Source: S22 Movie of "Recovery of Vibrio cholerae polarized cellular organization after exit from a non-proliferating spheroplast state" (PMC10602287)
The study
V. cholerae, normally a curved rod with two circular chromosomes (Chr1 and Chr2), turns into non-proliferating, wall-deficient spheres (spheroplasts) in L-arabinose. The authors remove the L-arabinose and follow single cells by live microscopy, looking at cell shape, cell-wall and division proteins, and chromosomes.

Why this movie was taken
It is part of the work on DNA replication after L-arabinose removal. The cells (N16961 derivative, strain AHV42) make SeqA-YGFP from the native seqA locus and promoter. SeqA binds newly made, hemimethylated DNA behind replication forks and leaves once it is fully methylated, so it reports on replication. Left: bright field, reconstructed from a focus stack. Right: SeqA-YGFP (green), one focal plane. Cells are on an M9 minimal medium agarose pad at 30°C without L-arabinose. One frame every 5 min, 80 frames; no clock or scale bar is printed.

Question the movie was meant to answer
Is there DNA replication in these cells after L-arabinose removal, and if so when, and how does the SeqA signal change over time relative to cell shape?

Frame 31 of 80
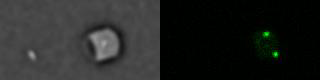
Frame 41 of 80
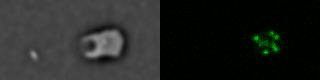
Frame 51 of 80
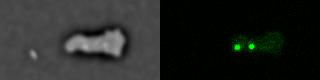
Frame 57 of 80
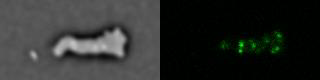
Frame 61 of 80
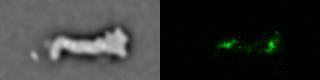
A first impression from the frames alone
Two cytoplasmic prongs meet around the pocket and the enclosed space vanishes in about 20-25 min, leaving a topological puzzle. Seen: prongs flank an open dark space at frame 39, a closed ring surrounds a round dark centre at frame 43, the centre shrinks at frame 46 and a solid tip is present at frame 48. Inference: if the prongs truly join, the cell must fuse its own inner membranes and expel or absorb trapped periplasm. If the prongs are instead the rim of a cup seen in section, the cup mouth could simply close or evert with no fusion. Both are unusual in a bacterium and they predict different membrane remnants. The pocket's identity rests on sister movies, not on a marker here.

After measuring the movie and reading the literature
Recovering cholera cell encircles, then clears, its pocket
As this wall-less cholera cell recovers, its body appears to close around a dark pocket that vanishes within about half an hour, an event the paper already describes as engulfment of surplus periplasm; whether the pocket is ever truly sealed cannot be told from these movies.

The decisive tests, depth imaging, membrane labels or photoactivating one prong, cannot be run on these movies, so whether the prongs fuse is untested.

The event itself is real. As this V. cholerae spheroplast returns to growth, its body wraps round a pocket. The prongs are open to frame 41; the weakest point of the outer rim then rises from -4 at frame 41 through 2, 5 and 17 to 33 at 45, while the dark centre goes from -40 to -3 by 46 and is lost by 47-48. At a stricter threshold the hole is enclosed only at 45-47. From first rim to loss takes about 30 min. The bright field merges 32 planes, so a closed outline need not be a closed structure.

A ring that then clears was measured in 2 of 5 sister movies, S1 and S2. S3 is weak, its rim at background. S5 and S6 showed none in sampled frames.

Sister movies carry the marker S22 lacks. The pocket holds periplasmic mCherry in 3 of 3 (S1-S3), and in S2 is poor in cytoplasmic YGFP, about 0.2 of the cell mean. In 3 of 3 the red later loses compactness and then appears as a bright body outside the cell at a different site, at frames 54, 63 and 73. In S1 the blob visibly becomes a crescent hugging the tip as the hole fades. S22 has only a faint outside bleb at frame 58.

This leans me slightly towards a cup that narrows and drains (about 50%) over a briefly sealed pocket that reopens (about 38%). Several results weaken the lean. In S2 the dye stays compact inside a strong ring for about 35 min. In S3 the red blob outlasts the bright-field hole. Blobs are clipped, and summed red rises by over a third in S3 before falling, so totals cannot prove that nothing was lost. YGFP may bleed into red in S2. An A22-treated cell keeps a ring for about 300 min.

The paper already reports pocket, ring, periplasmic identity, engulfment and vesicle extrusion (Figs 1A, 2, 3C) and suggests membrane fusion with FtsK at the leading edge. Fig 4A shows this same cell before and after the ring. What remains is small: the dye spreading before the vesicle forms is not described in the passages I read, though Fig 1A at 250' displays it. The nearest other paper I opened, on vacuoles in enlarged protoplasts, has no such transient engulfment. The finding is known; its topology stays open.

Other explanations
Cup mouth narrows and drains, no fusion (about 50%). For: in S1 the blob turns into a crescent hugging the outside of the tip over frames 39-43 as the hole fades; in S3 red spreads along the envelope. Against: S2 stays compact for 35 min in a strong ring; no 3D data.
Prongs truly join, inner membranes fuse, and a briefly sealed pocket later reopens (about 38%). For: S2 rim 59-71 around a centre of -85 to -109; the paper places FtsK at the leading edge and suggests fusion; an A22-treated cell keeps a ring from 400' to 700'. Against: the dye later reaches the periphery and leaves, which needs a second opening; no membrane label.
Groove or through-hole seen in projection (about 12%). For: projected bright field, pad-confined cells, the S2 pocket is nearly empty of YGFP in the plane imaged. Against: nothing decisive.
Optical or reconstruction artefact (under 3%). Against: gradual, repeated in S1 and S2, matched by fluorescence.
Direct expulsion to the medium, or mixing into the cytoplasm, as the hole closes (low, but not excluded by the clipped sums). Against: no outside body is seen at that time in S1-S3, and mCherry is in outside bodies later.

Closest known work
PMC10602287 (source, opened in text and figures): the same event and the same cell; fusion already suggested. Left over: only the description of the dye spreading before a vesicle appears, 3 of 3 marked cells, and Fig 1A already displays that without comment.
PMC7264237 (opened, passages): vacuoles in enlarged Lelliottia spheroplasts and Enterococcus protoplasts, and a vacuole made by inward ballooning of the plasma membrane at a needle. Differs: enlargement under penicillin, no rod recovery.
PMC7991099 (opened, passages): E. coli L-form conversion and reversal, with vast periplasm in some cells; differs in that the cytoplasm divides inside an intact outer membrane; no engulfment in the passages read.
PMC4401780 (V. cholerae beta-lactam spheres) and PMC8386018 (plasmolysis at E. coli tips with outer-membrane vesicles): search openings only, not opened.

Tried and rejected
Enclosed-depth fill in S22 locked on the dark halo outside the cell; replaced by a seeded tracker with a radial rim profile. In sister movies that tracker follows the S1 hole at 36-40 and S2 at 44-56; it wanders off after 40 in S1 and after 57 in S3, and those values are not used. S3 gave a weakest rim of 0 and -3 at frames 56-57, so it does not count as a ring. A box measurement of the S22 bleb was contaminated by the growing tip, so the bleb rests on viewing. SeqA-YGFP was tried as a cytoplasm marker for the rim and dropped: it is in foci at these frames. The earlier idea that steady summed red proves no loss was dropped, because blobs are clipped and sums rise in S3 and S1. The stronger claim that the pocket is never sealed was dropped, because S2 does not support it. First scripts failed on a missing module.

